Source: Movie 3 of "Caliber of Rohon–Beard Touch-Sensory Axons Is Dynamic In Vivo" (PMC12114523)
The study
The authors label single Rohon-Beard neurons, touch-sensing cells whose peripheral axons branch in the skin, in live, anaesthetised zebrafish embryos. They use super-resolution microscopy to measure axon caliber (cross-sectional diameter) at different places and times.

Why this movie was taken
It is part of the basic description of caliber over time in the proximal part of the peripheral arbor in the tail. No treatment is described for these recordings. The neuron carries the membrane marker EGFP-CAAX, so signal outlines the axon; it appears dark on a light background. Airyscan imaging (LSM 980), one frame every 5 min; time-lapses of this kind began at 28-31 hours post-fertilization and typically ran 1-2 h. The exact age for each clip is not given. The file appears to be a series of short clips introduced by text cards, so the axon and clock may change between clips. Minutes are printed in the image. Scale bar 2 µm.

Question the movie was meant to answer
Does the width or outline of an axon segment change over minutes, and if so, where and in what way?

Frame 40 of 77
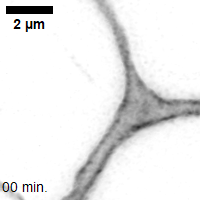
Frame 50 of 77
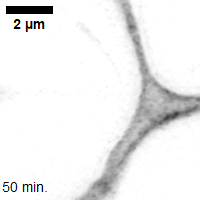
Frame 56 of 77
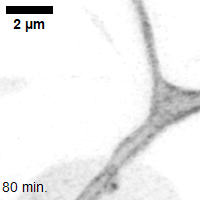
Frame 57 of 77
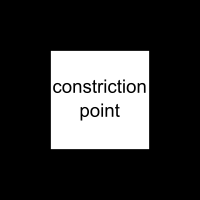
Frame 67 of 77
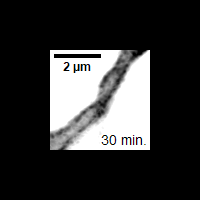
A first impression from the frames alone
Thin limb and third limb may change width in opposite directions across the fork. Frames and notes: the thin limb is wide at 20-25 min and again at 55 min. At 55 min the constriction clip (frame 72) shows the third limb slim on both sides of its neck, with only a short bead. At 40 and 80 min the third limb's fork-side stretch is broad and pale while the thin limb is slim. At 60-65 min the third limb refills as the thin limb empties. This weakens Note 10 and the summary, which found no opposite change in the neighbours but judged the 55 min fork frame alone. Inference: cytoplasm may slosh between two branches through the fork, so 'segment widen/narrow' and bulging beside the 'constriction point' could be one flow seen in two crops. Counter-evidence: at 45 min the third limb is slim, while the thin limb appears slim at both 40 and 50 min, and at 70 min both have some swelling.

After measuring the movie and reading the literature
No reliable width see-saw between two branches
Two branches meeting at a fork in one fish touch-nerve fibre each change width from minute to minute, but over 17 time points they show no reliable see-saw, and the impression rests mainly on one frame.

First, what could not be tested: the proposed flow. The label marks membrane, frames are 5 min apart and the images are 2D, so no fluid movement is visible. Only widths can be compared, at one fork, in one recording, at 17 times.

In fish touch neurons the peripheral axon forks repeatedly in the skin and each branch swells and narrows over minutes. The first reader thought that when one branch was wide its neighbour was slim.

Part of this holds. The 'segment widen/narrow' and 'constriction point' clips are one recording: they overlay at all 17 times (correlation 0.95-0.99). The thin branch is wide at 20, 25 and 55 min (0.55-0.58 um against 0.35-0.49 otherwise). At 55 min the third branch is at its narrowest. But the clips show the same stretch, so the second adds no independent evidence (r=0.94 between them).

The see-saw does not hold. The correlation is -0.32 (p=0.20), and -0.11 without the 55 min frame; edge threshold makes no difference. Membrane signal gives -0.06. Both branches are wide at 25 min and slim at 45 min. Outside 50-60 min, 7 of 14 steps are opposite, which is chance. In Movie 2, 0 of 6 branch pairs are significantly opposed.

Some results lean the other way. Step correlations are negative in all seven third-branch measures (-0.29 to -0.58), one reaching p=0.01 before a stricter shuffle gave p=0.053. Two bands are most negative at true alignment among 17 time shifts; five are not. Five of seven larger steps are opposite. These lean on the 50-60 min event: without its two steps the correlations run from -0.28 to +0.16, none significant. In that event the estimated volume changes are similar in size, which is suggestive but happens once.

The negative has limits. Full exchange would have been detected in 84% of simulations, half exchange in 30%, quarter exchange in 9%. So exchange as the main driver is unlikely; occasional or partial exchange is not excluded.

The best account, about 75%, is largely independent fluctuation with a coincidence at 55 min. Its cause is untested. The paper shows this widening in Fig 5C and finds sister branches largely uncorrelated in 31 neurons despite a shared cytoplasm (Fig 3C), but does not report the comparison over time. Other opened papers concern actin waves widening neurites and membrane-driven pearls, not exchange across a fork.

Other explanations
(1) Fluid exchange between the two limbs as the main driver: about 5%. Full one-for-one exchange injected into the data gave mean r=-0.62 and was detected in 84% of simulations by levels and 69% by steps; not seen.
(2) Occasional or partial exchange, e.g. only at 50-60 min: about 15%. For: near-matched volume steps and negative step correlations carried by that event. Against: no second such event; at 20-25 min the third limb grew .71 -> .82 while the thin limb stayed wide. NOT EXCLUDED: power is 30% (levels) or 21% (steps) for half exchange, 9% for quarter exchange.
(3) Imaging effects (flattened axon rotating in projection, focus): about 5%. Bleaching is real (99th percentile 153 -> 113), but the result does not depend on edge threshold. Rotation cannot be tested in 2D. No duplicated frames.
(4) Common stretch should move the limbs together; not seen consistently. Not tested separately.

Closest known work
Nearest: PMC12114523 (source, opened): same clips; sister calibers largely uncorrelated in 31 neurons at one time. Left as new: only a time-resolved check of one fork (plus two in Movie 2), which is negative. 
PMC4805541 (opened, keyword passages): actin waves widen neurite shafts, with volume rise, in cultured multipolar neurons, argued to promote competition; differs in cell stage and in being waves from soma to tip, not exchange across a fork. 
PMC11706780 (opened, keyword passages): membrane mechanics set axon pearls, which stayed stable during imaging. 
PMC7105375 (abstract only): actomyosin skeleton controls axon diameter. 
PMC3911915 (abstract only): model of competitive outgrowth by length. Searches 24-27, 31, 32 showed no report of opposite caliber change across an axon fork.

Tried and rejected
Template registration failed, replaced by overlap search. Constriction-clip widths by profile (zero widths) and at threshold 0.45 (r=-0.01 against the fork clip) failed validation and are not used. Best-band scan not significant. Neck-step correlation of -0.61 weakens to -0.38, p=0.15 at threshold 0.3 and to -0.28, p=0.33 without the two steps around 55 min. Right limb visible too briefly (r=-0.31, p=0.28; without 55 min -0.37, p=0.21). Cannot be run here: 3D volumes, a cytoplasmic volume marker, photoactivation, faster sampling. Fig 5F not digitised (overlapping lines).

